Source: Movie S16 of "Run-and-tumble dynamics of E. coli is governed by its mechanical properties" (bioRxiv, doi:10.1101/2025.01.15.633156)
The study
The authors build a detailed computer model of E. coli (body, several helical flagella, surrounding fluid) and ask how body shape, flagella, their hooks and their arrangement affect run-and-tumble swimming. They also film real bacteria to compare with the model.

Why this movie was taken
It is one of the movies cited with the comparison of simulated and real bacteria in the tumble phase. The frames show it is an experimental recording. Its own legend was not available, so the exact case is unsure. The strain is probably AD62 (wild-type-like motility), used for tumbling. The body expresses GFP (green); flagella are labelled with Alexa 647 (red); the two images are superimposed, so overlap looks yellow. The bacterium swims in motility buffer while a 3D tracking stage moves to keep it in view and in focus, so image position is not its true path. Single panel; printed clock 0 to 0.65 s; the stated 80 frames per second fits. No scale bar in the frames shown.

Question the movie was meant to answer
How are the body and flagella arranged and oriented over time in a freely swimming bacterium, and how does this compare with the model?

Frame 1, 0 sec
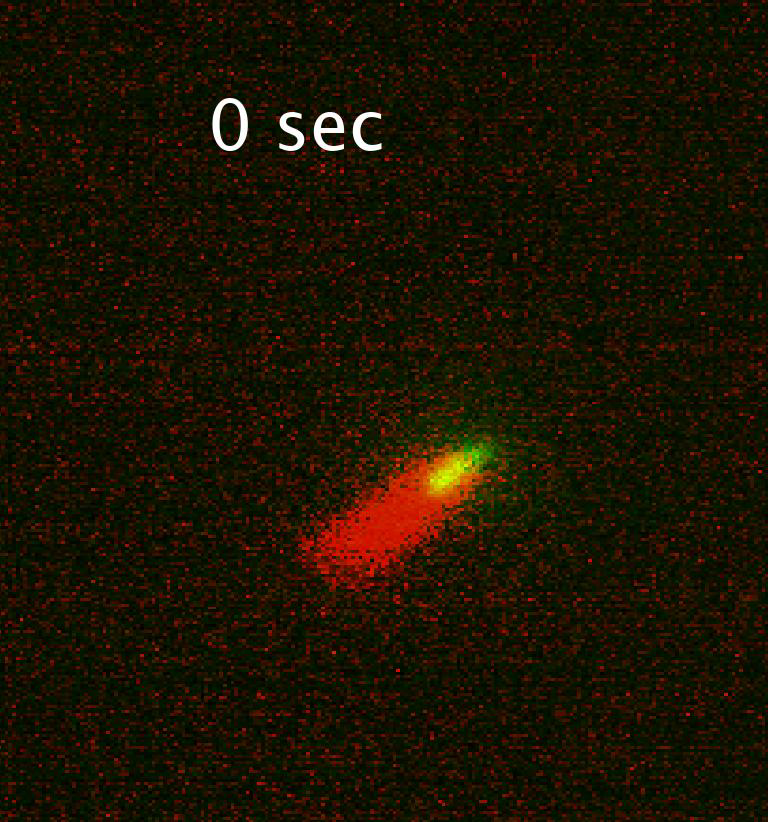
This *E. coli* cell appears to be in the run state, its flagella gathered into one bundle behind the body. The Alexa 647 signal forms a single tapered stream, longer than the GFP-filled body and nearly in line with it, with no filament visibly splayed out. The label also overlaps the rear of the body, probably because filaments rooted along its sides sweep back past it before joining the bundle. The leading pole is nearly free of flagellar signal.

From other work, each filament is a stiff helix turned by a rotary motor in the cell envelope, through a short flexible hook that lets it bend back along the body. When all motors turn counterclockwise, the left-handed filaments wrap together and push, while the body counter-rotates to balance the torque. If CheY-P switches one or more motors to clockwise, their filaments can leave the bundle and change helical form, and the cell tumbles and reorients.

The stream is wider than the body and shows no separate helices, as expected if filaments turn about once or more per 12.5 ms frame, though defocus or a loose bundle could add to this. One frame cannot prove swimming; the coming frames test whether this alignment holds or breaks in a tumble.

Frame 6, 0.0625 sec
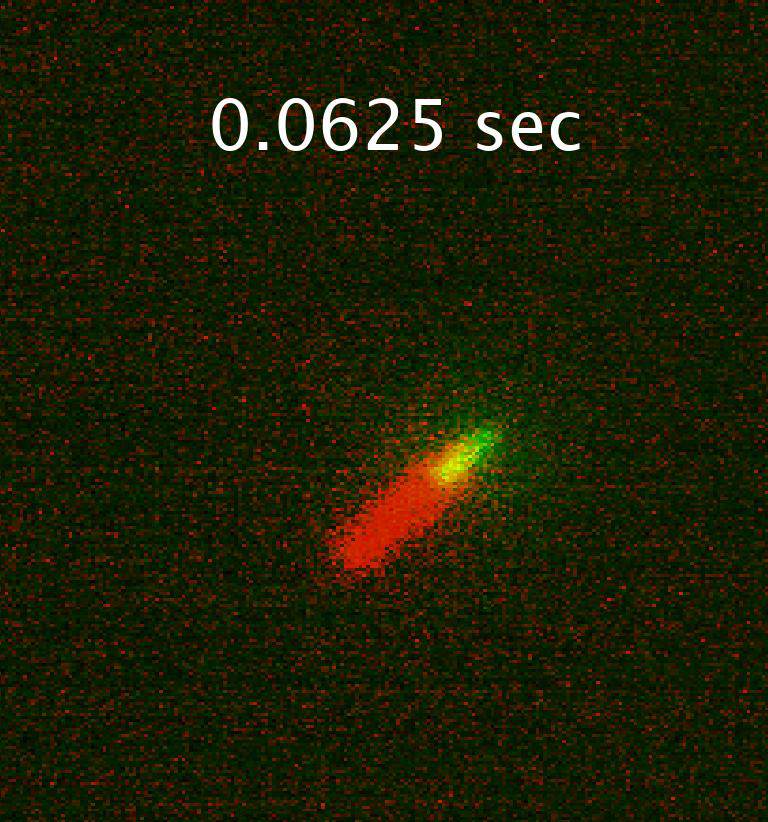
The cell is still in the run configuration: over five frame intervals the flagella stay together behind the body, and none visibly leaves the bundle, so there is no sign yet of a motor reversal strong enough to start a tumble. The labelled stream becomes about 14% narrower and slightly shorter. The filaments may be wrapping more tightly, but the bundle could also be tilting or coming into better focus, and a projected image cannot separate these.

The GFP body does not hold a fixed angle to the bundle. It tips about 12–15° out of line by 0.025 s, is back along the bundle at 0.0375 s, and then stays within a few degrees of it to 0.0625 s as both steepen together by roughly 5°. This brief tilt looks like wobble: an off-axis bundle makes the counter-rotating body precess. In other work, *E. coli* bodies roll at roughly 10–30 Hz, and at about 10 Hz in optically trapped cells (PMC3917375). The swing fits that range, but six frames are too few to show a regular cycle.

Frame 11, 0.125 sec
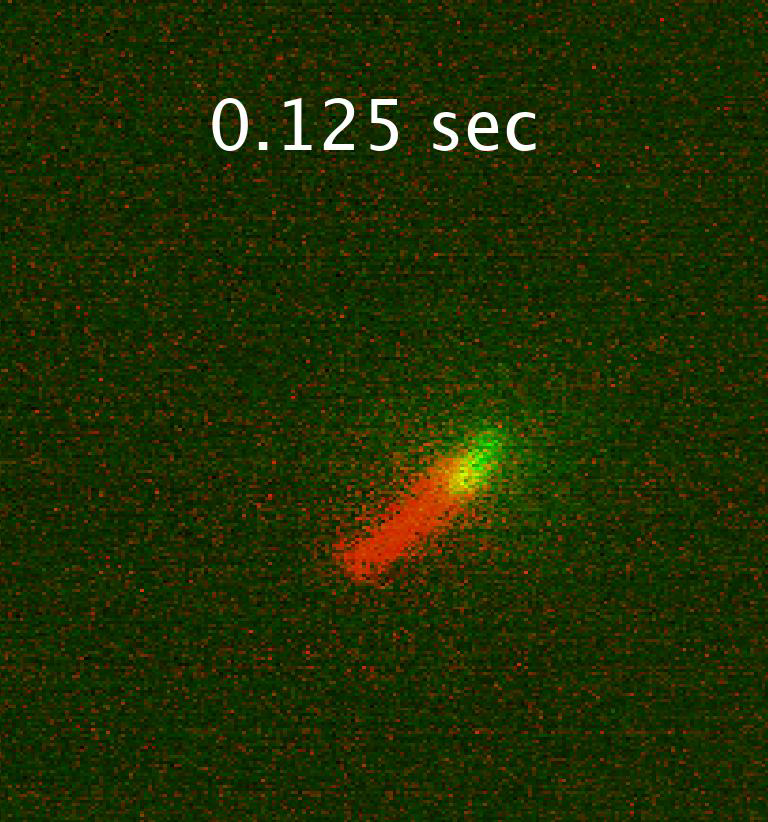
The cell keeps running, and its body wobble now looks rhythmic. The GFP body lies at a shallow angle at 0.075 s, tips steeply across the bundle axis at 0.0875 s, returns by 0.1 s and is steep again at 0.125 s, while the bundle turns far less. The two steep phases are about 0.0375 s apart, or roughly 27 Hz, within the body-roll range given earlier. With only about three frames per cycle the rate is approximate, and a faster motion could be undersampled.

This supports a body precessing as it counter-rotates against the bundle's torque. The hooks' flexibility probably lets the body tilt while the filaments keep their common axis.

The bundle's width has held nearly steady since 0.0625 s, so its earlier narrowing has not gone further. No filament visibly separates, so a tumble has not visibly begun.

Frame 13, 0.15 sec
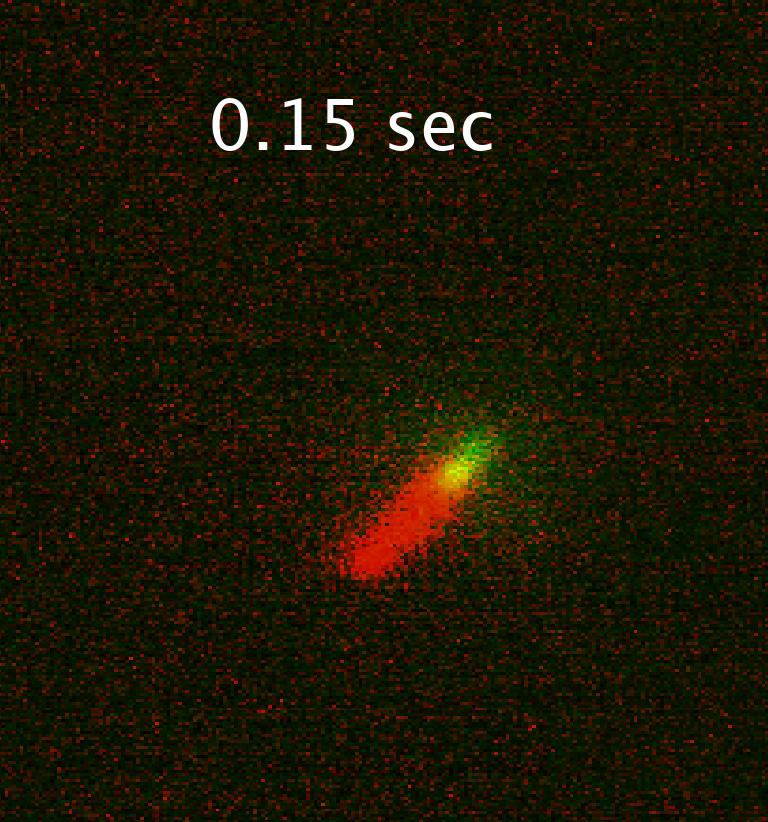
The cell is still running with its flagella bundled, and its body continues to wobble. The GFP body lies steeply at 0.125 s, about 13° shallower at 0.1375 s and steeply again at 0.15 s. In the middle frame body and bundle are closest to parallel, but flagellar label runs along one flank of the body's rear; by 0.15 s the body has tipped out of line again. A body rolling about an axis that is not its own would show this, with filaments rooted on its sides passing from one flank to the other in projection.

The bundle swings the same way, but only by roughly 5°, so body and bundle probably precess partly together, coupled through the hooks, with the body moving more. The steep phases are now only 0.025 s apart, so my 27 Hz estimate is too precise: this is the sampling limit, and the true rate is uncertain.

The bundle keeps about the same width, and no filament separates, so there is still no visible tumble.

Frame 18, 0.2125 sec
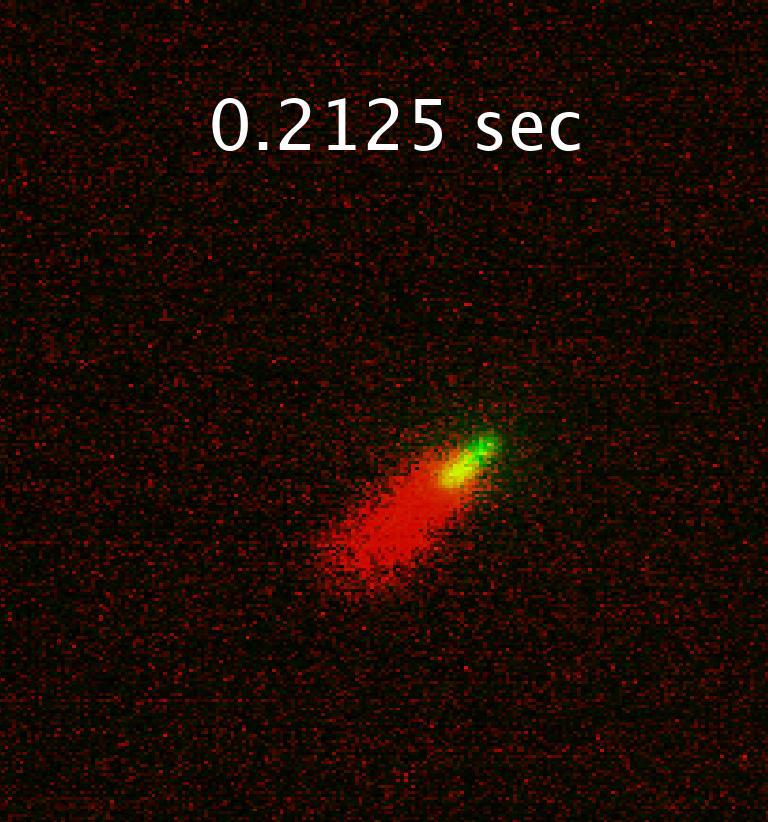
The cell is still pushing with its flagella held together behind the body, but the bundle is now widening, mostly toward its free end. From 0.1625 s to 0.2125 s the Alexa 647 stream broadens steadily, and its far end changes from compact to wide and diffuse. This lasts several frames, so it is more than flicker. The filaments may be loosening, for example as one motor slows or reverses, which would be an early step toward a tumble.

A second explanation fits about as well: the GFP body sharpens as the bundle blurs, as if the cell were pitching so that its body enters the focal plane while the bundle's tip leaves it. Display scaling also shifts. No separate filament is visible, so I would not call this a tumble.

The body keeps wobbling: steep at 0.15 s, shallower, steep at 0.1875 s, shallowest at 0.2 s, then partway back. The 0.0375 s spacing recurs, but sampling still limits the rate.

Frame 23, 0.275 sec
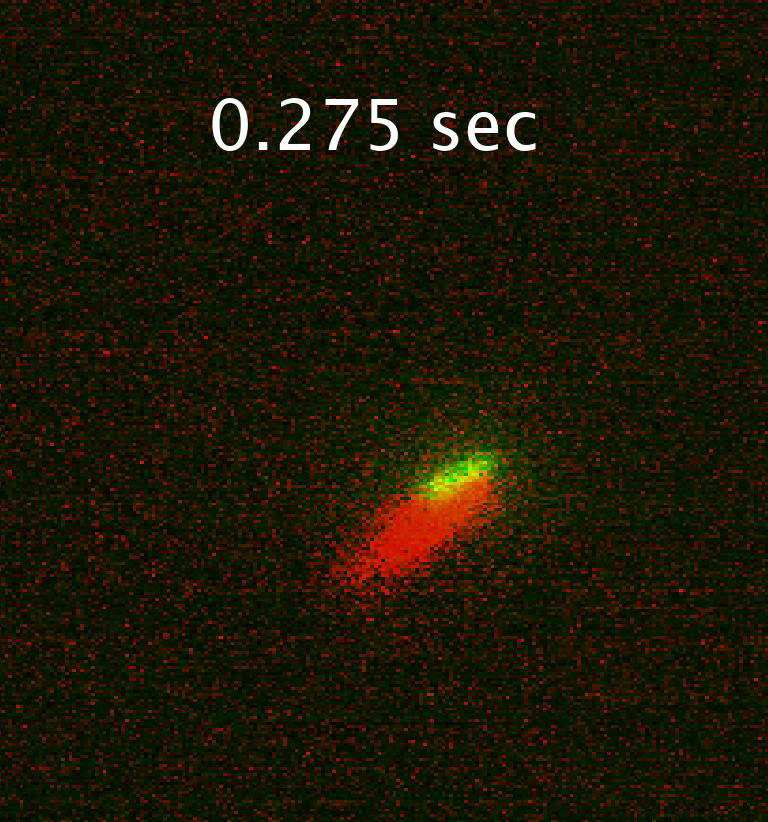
The flagella remain in one bundle, but the body ends this interval lying beside the front of that bundle rather than ahead of it. The Alexa 647 stream is still broad at 0.225 s, then narrows through 0.25–0.2625 s, with a more compact free end. The earlier widening was therefore temporary: it did not lead into a tumble, and a passing tilt or brief loosening fits it better.

The GFP body steepens at 0.25 s, then swings about 30° to a shallow angle by 0.275 s, while the bundle axis turns much less. Flagellar label now runs along one flank almost to the leading pole. Filaments rooted far forward on that side probably became visible as the body rolled, with their hooks bending them back into the bundle.

This is the largest sideways offset so far. It could be an extreme of the wobble, or a motor reversal starting to unbalance the bundle. With no filament visibly separating and only one frame showing it, I cannot yet call it a tumble.

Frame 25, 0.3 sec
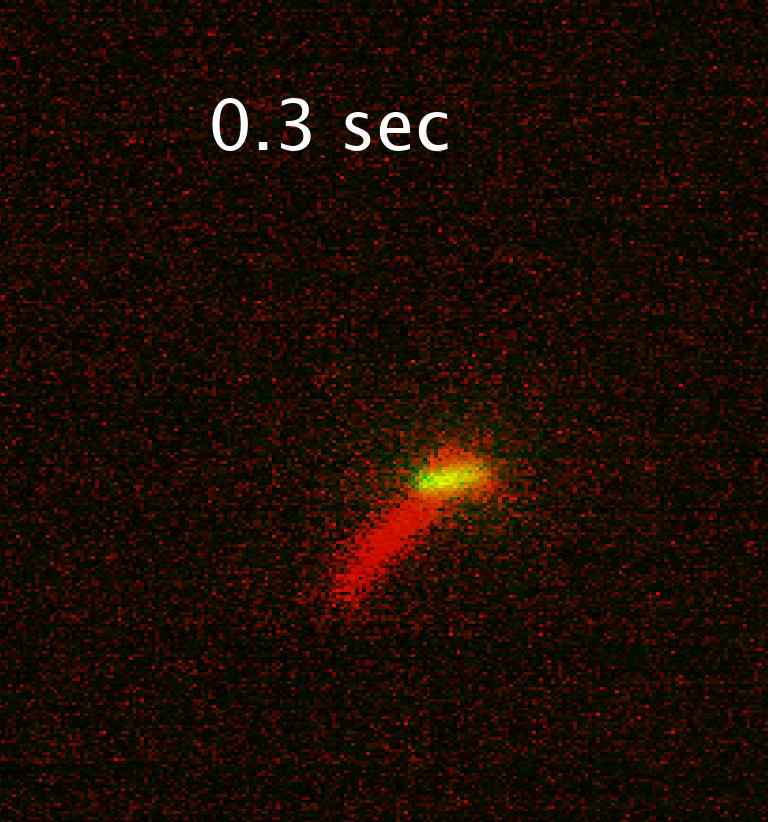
The cell's body and bundle now bend away from each other, giving the first arrangement that could be the start of a tumble, though the run has not clearly ended. From 0.275 to 0.3 s the GFP body keeps turning shallower while the bundle turns the other way, so a mismatch of roughly 10° grows to about 40°. Earlier they often swung together; the flexible hooks probably allow this kink.

The Alexa 647 signal lies along one flank up to the leading pole at 0.2875 s. By 0.3 s most of it there is gone, and a diffuse patch appears on the opposite flank and around that pole. The body may have rolled, carrying forward-rooted filaments across. Alternatively, a motor may have reversed and its filament may be leaving the bundle; the slimmer trailing bundle would fit, but focus or display scaling could also narrow it. No separate filament is resolved. A patch that persists or spreads would favour unbundling; return within a wobble cycle would favour rolling.

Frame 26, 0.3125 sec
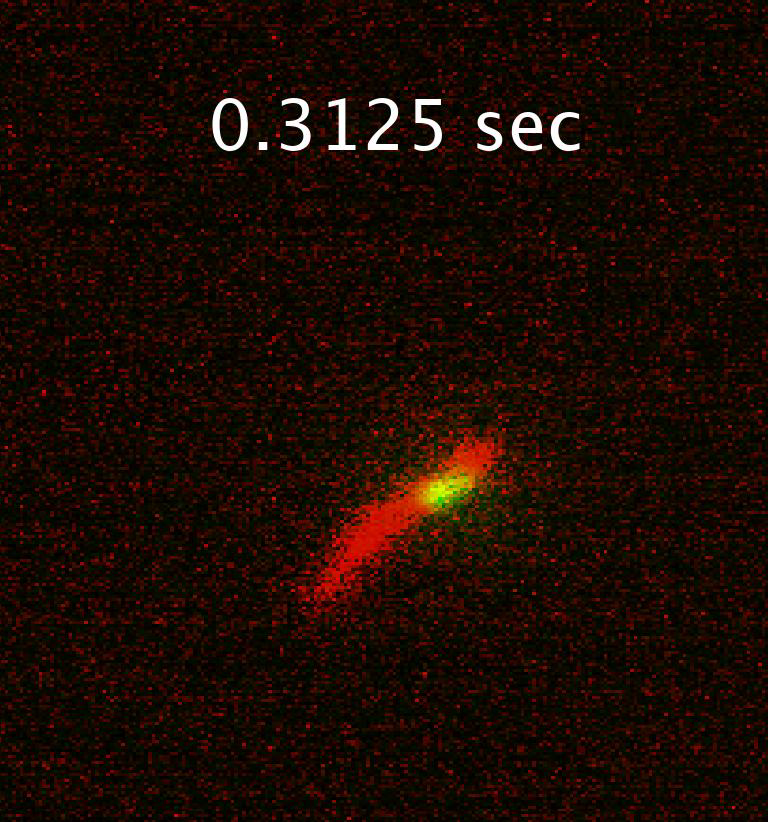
The cell has probably begun to tumble: flagellar filament now reaches forward past the leading pole, where a bundled cell should carry almost none. The diffuse Alexa 647 patch seen around that pole at 0.3 s has become a distinct projection extending roughly half the visible body length ahead. It has persisted and spread, which favours unbundling over body roll alone, as roll would mainly carry label from flank to flank.

One or more forward-rooted motors have probably switched to clockwise, driving their filaments out of the bundle, though neither rotation direction nor helical form is resolved. Most label still trails behind, so the unbundling looks partial. That trailing bundle is now slightly bent and more tapered, as might follow from losing a filament.

The kink between body and bundle has partly closed, from about 40° to 15–20°, so the kink itself was a weaker sign than the forward label. The GFP body also looks shorter; if its front is tilting out of focus, the projection's length past the pole is overstated.

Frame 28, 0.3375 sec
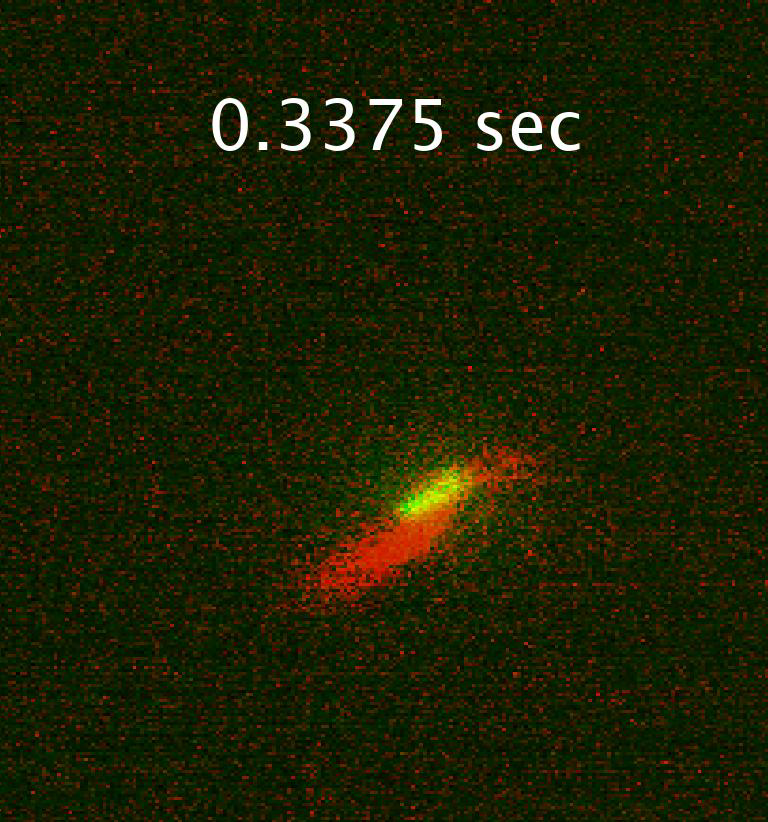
The cell stays partly unbundled, with most of its flagella trailing while some filament still reaches past the leading pole. That forward Alexa 647 signal has now lasted three frames, about as long as one apparent wobble cycle, which strengthens the case for a tumble over a passing roll. It also moves: at 0.325 s it stands off one flank, and by 0.3375 s it is fainter and points at a shallower angle. A filament sweeping around on its hook could do this, although focus and changed display scaling may explain the fading.

The trailing filaments straighten, then broaden and shift beside the body, leaving the rear pole almost bare. Their shared axis is probably being displaced as forces on the body become unbalanced. The GFP body swings steep and partly back, and looks longer again, so its shortness at 0.3125 s was probably tilt.

The trailing bundle has turned about 15° since 0.3125 s, more than in the run's small swings, but this could still swing back, and no large reorientation is visible yet.

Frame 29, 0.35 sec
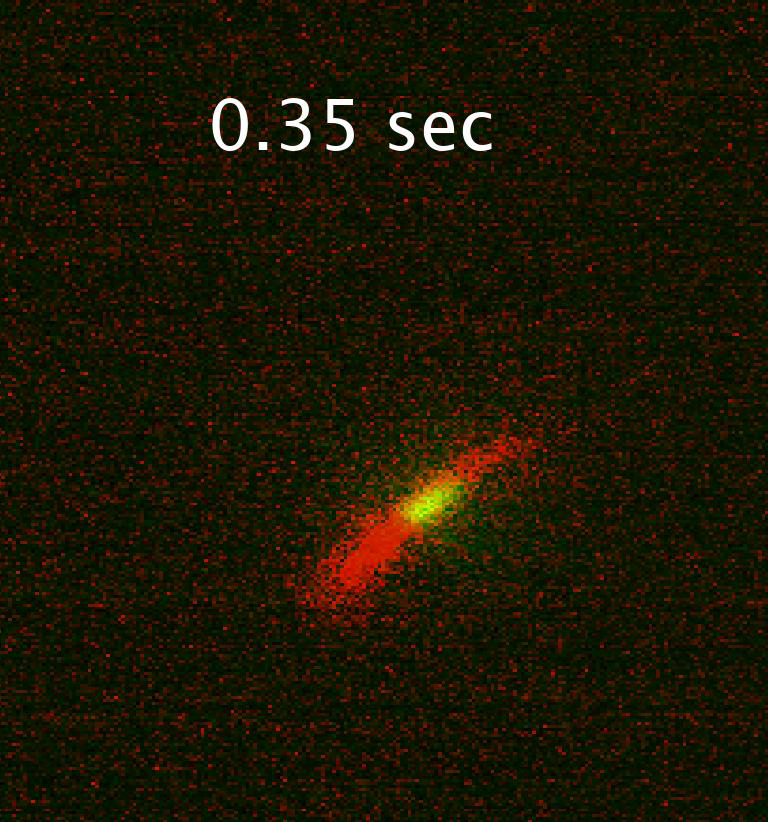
The cell remains partly unbundled, with flagella extending from both ends of the body, which strengthens the case for a tumble. The forward Alexa 647 signal, now in its fourth consecutive frame, sharpens from a faint, diffuse patch into a narrow projection about as long as the visible GFP body. Its fading at 0.3375 s was therefore probably focus, scaling or a passing orientation, not a return to the bundle. One or a few filaments probably still point forward, driven by reversed motors, though rotation direction and helical form remain unresolved.

The trailing filaments move back from the body's flank to its rear pole, and their axis turns by roughly 10–15°. The sideways displacement was thus brief. Forward and trailing groups now meet at a shallow bend across the body, so their forces probably no longer share one axis. The GFP body looks shorter again, most likely through tilt out of the focal plane. Neither body nor bundle has yet settled on a clearly new direction.

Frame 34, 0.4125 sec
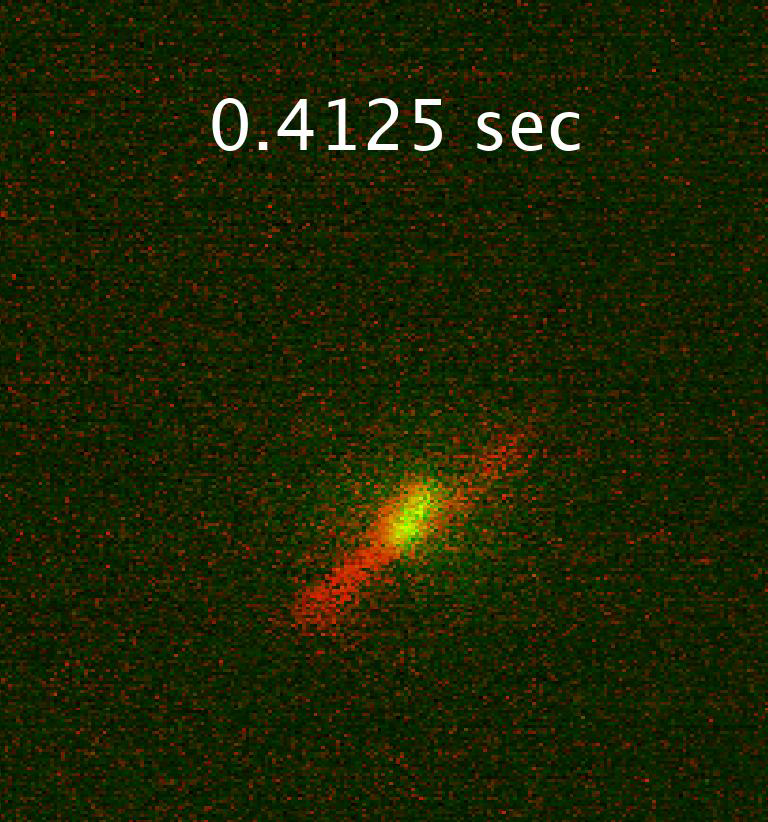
The cell stays in a two-ended arrangement, and this partial unbundling is holding rather than spreading. Forward flagellar signal is present in every frame, so it has now lasted about 0.1 s. In other work, tumbles last about 0.1 s on average (PMC8291660). Most filament still trails, probably still pushing, while one or a few forward filaments probably remain on reversed motors.

The GFP body keeps wobbling: steep at 0.3625 s, shallow at 0.375–0.3875 s, steep again from 0.4 s. The forward filament tilts broadly in step with it, so body motion may explain much of the sweep I attributed to its hook. The trailing bundle also shifts beside the body again at 0.375 s, 0.0375 s after its earlier displacement, so that shift now looks more like wobble than unbalanced force.

By 0.4125 s the two flagellar groups lie nearly parallel, with the body tipped across them. The trailing group has dimmed by about a fifth since 0.3625 s while the forward group holds its total signal, but the display is scaled frame by frame, so loss of a trailing filament is uncertain. The cell has not visibly reoriented much.

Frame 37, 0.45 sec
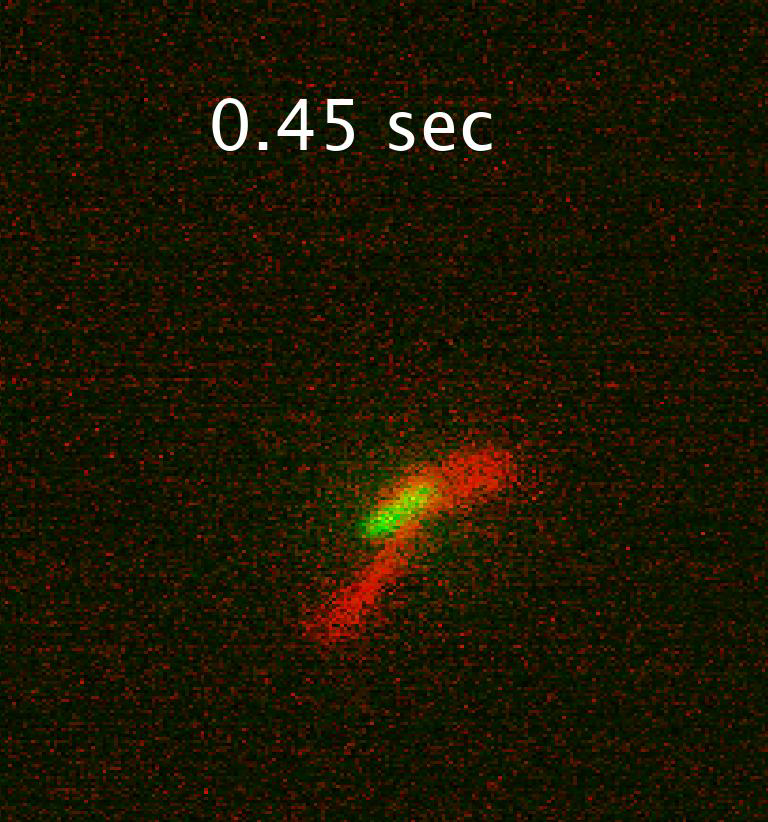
The cell's tumble now appears to deepen, with more flagellar filament gathering ahead of the body. At 0.425 s the forward Alexa 647 signal is still faint, but by 0.4375 s a dense patch covers the leading pole, and by 0.45 s it is a broad, compact group. Its share of the label outside the body rises from about 37% to just over half in these two frames, so the groups are now about equal. I said the unbundling was holding rather than spreading; it may now be spreading, perhaps because another motor reversed or its filament was pulled out of the bundle. However, the trailing group dims only slightly over the same frames, so filaments tilting into focus or emerging from over the body could supply part of the gain. The short, wide shape could also reflect a change in helical form, which is not resolved.

The two groups, nearly parallel at 0.4125 s, now meet at roughly a 20–25° bend. The trailing group emerges beside the body, leaving the rear pole bare, as in earlier wobble, while the body swings shallower. Off-axis forces of this kind could turn the cell, but a lasting new direction is not yet visible.

